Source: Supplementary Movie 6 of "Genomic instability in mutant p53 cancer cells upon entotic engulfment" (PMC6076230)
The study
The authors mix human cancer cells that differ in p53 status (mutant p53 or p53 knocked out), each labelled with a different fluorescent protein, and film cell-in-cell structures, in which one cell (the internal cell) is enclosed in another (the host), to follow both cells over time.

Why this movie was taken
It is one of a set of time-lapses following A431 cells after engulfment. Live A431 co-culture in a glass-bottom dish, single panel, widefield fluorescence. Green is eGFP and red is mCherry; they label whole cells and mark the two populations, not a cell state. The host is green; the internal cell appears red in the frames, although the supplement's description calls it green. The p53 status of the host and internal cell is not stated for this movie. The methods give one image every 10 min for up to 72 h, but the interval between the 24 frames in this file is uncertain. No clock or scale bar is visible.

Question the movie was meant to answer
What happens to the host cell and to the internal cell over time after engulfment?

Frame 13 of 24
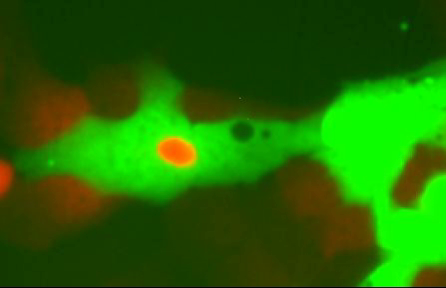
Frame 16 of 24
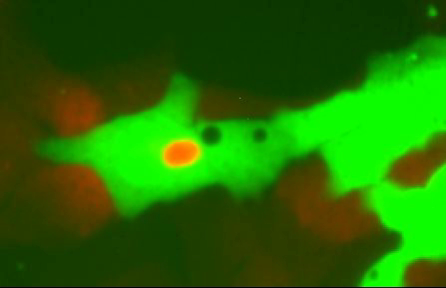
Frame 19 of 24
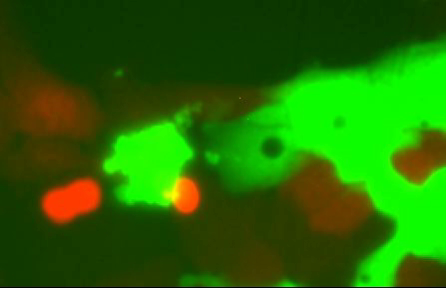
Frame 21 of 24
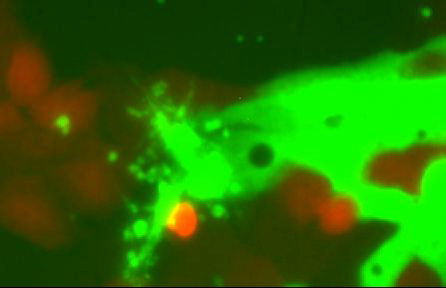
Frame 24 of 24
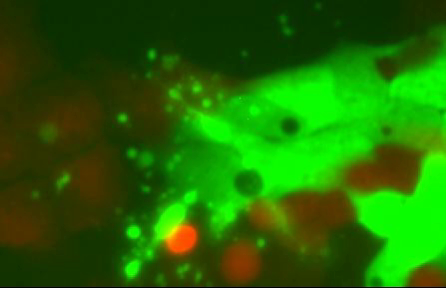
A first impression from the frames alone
The vacuolated neighbour appears to round up in the same frame as the host, hinting that the two may be sister cells. Seen: in frame 17 the host becomes a sphere, and the spread, moderately bright eGFP neighbour is replaced by a smooth, bright, rounded bulge at about its former place. By frame 18 dim, spread cytoplasm with strands is back. The notes mention only separation and respreading. The two cells also look continuous until a seam appears around frames 11-13. Inference: they could be sisters that stayed joined late and entered mitosis together, one recovering and the captive-bearing one dying. That would make a natural paired control. A passive recoil when the host let go is the main alternative.

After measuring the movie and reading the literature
Neighbour rounds with host; sisterhood not supported
In one event, a cell touching the cell-in-cell host seems to ball up in the one frame where the host does and then spreads again, possibly an ordinary division of its own, but nothing in the movie shows that the two are sisters and two measurements lean against it.

When an adherent cell divides it pulls in, becomes a bright ball, then spreads again. In frame 17 the A431 host with its red captive balls up. Does the vacuolated green cell beside it do the same, and are the two sisters? Limits first: this is 1 event in 1 movie, seen in 1 frame, with no DNA marker, no furrow and no lineage. Neither mitosis of the neighbour nor kinship can be tested in this file.

The bulge is real. The neighbour's spread cytoplasm disappears, the gap falls almost to background, and an arc of radius 28.5 px with sub-pixel fit error stands where the neighbour's right half had been. The bright edge moves from 295 to 238 and back to 276 px. Its right side is lost in a saturated sheet, so calling it the neighbour is an inference.

Active rounding is the likeliest reading, about 60%. In 3 of 3 other host roundings looked at, neighbours did not turn into a saturated ball, while a neighbour that did round in Movie 8 was caught by the same measurement. But two of those three neighbours lost area, 21% in Movie 7, so recoil with the host keeps about 22%. Vacuoles hint at two daughters: two before, then one in the dim cell and a new one in the sheet at frame 19. The link spans 80 px through saturated pixels, and fusion fits the areas too. Integrated green halves in frame 18 but is back to nearly 90% in frame 19, so it gives no support.

Sisterhood is not supported. Contact and timing are its only evidence. Rounding of a neighbour near a rounding host is seen in 3 of 5 movies opened, and several green cells are rounded in frames 5-6 here. The host ball has 2.3-2.7 times the bulge's volume, little of it the captive, although a merged bulge may be undersized. Figure 3c matches frames 17, 20 and 24 at about 0.86 h per frame, and its 0.0 h panel, nearly 4 h before this movie starts, shows the host as a lone spindle. A shared parent would need a division in that window and then a short cycle, or a sister outside the crop. The seam from frame 11 need not be a late separation.

The parts of the paper read do not discuss the neighbour; the 17.5 h panel clips the bulge unlabelled. That sisters divide at similar times is known from tracked leukaemia lineages (PMC6303304). The original 10-min series from before 0.0 h, with phase contrast or a DNA label, would settle it. As it stands this is a probable coincidence in a busy culture, not a paired control.

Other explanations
1. Passive recoil when the host let go: about 22%. For: same frame, shared junction, strands; and neighbours do shrink in controls: Movie 7 attached neighbour 1,749 to 1,373 px (-21%) in f28-33, mean green 78 to 84; Movie 8 left-hand window 8,957 to 6,457 to 4,310 px in f39-41 (this fixed window loses area to movement and to the host leaving it). Against: in neither case, nor at Movie 8 f10-11 (153 to 158), did a neighbour become a saturated ball (0 of 3 events; Movie 8 f39-40 mean 147 to 147, 0 saturated pixels). The same measure catches a neighbour that does round: Movie 8 f11-12, 158 to 205, saturated pixels 0 to 1,287. Three events are few.
2. Bulge is the very bright sheet covering the neighbour: about 15%. For: merged on the right; the sheet overlaps this cell in f8-11. Against: it would advance about 57 px and retreat 38 px in two frames, and the neighbour's left half falls to near background rather than being covered.
3. Sisters dividing together: about 10%, counted inside the best explanation.
4. Saturation, focus or splice artefact alone: under 3%. Background 56 in f16-18 and no unusual inter-frame difference. Saturation does limit every size and intensity above.

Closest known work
PMC6076230 (source; opened): host mitosis, failed or tripolar division and death after engulfment; same event, no neighbour or sister comparison. 
PMC6303304 (opened), nearest for the sister idea: sister leukaemia cells have cycle durations correlated r=0.85, mean difference 2.3 h, so sisters dividing close in time is known; it has tracked lineages, no cell-in-cell. 
PMC5505699 (abstract only): mitotic deadhesion and rounding can drive entosis; about engulfment. 
PMC7132200, PMC4696517 (abstracts only): mitotic rounding in epithelia. 
Left as new: only an untested idea, a sister of a host as its paired control; no result.

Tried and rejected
Integrated green as a test for halving: inconsistent between f18 and f19 and limited by clipping and overlap. Vacuole area as fusion versus segregation: fits either. Seam as abscission: no rounding seen around f8-13, and overlapping cells can reveal a seam as they shift. Movie 4: no same-colour neighbour touching the host, no test. Automatic circle search finds the host and f6 sphere but misses the merged bulge, which was fitted on its free edge only. Earlier draft gave the Movie 7 neighbour's shrinkage as 13%; from f28 to f33 it is 21%.

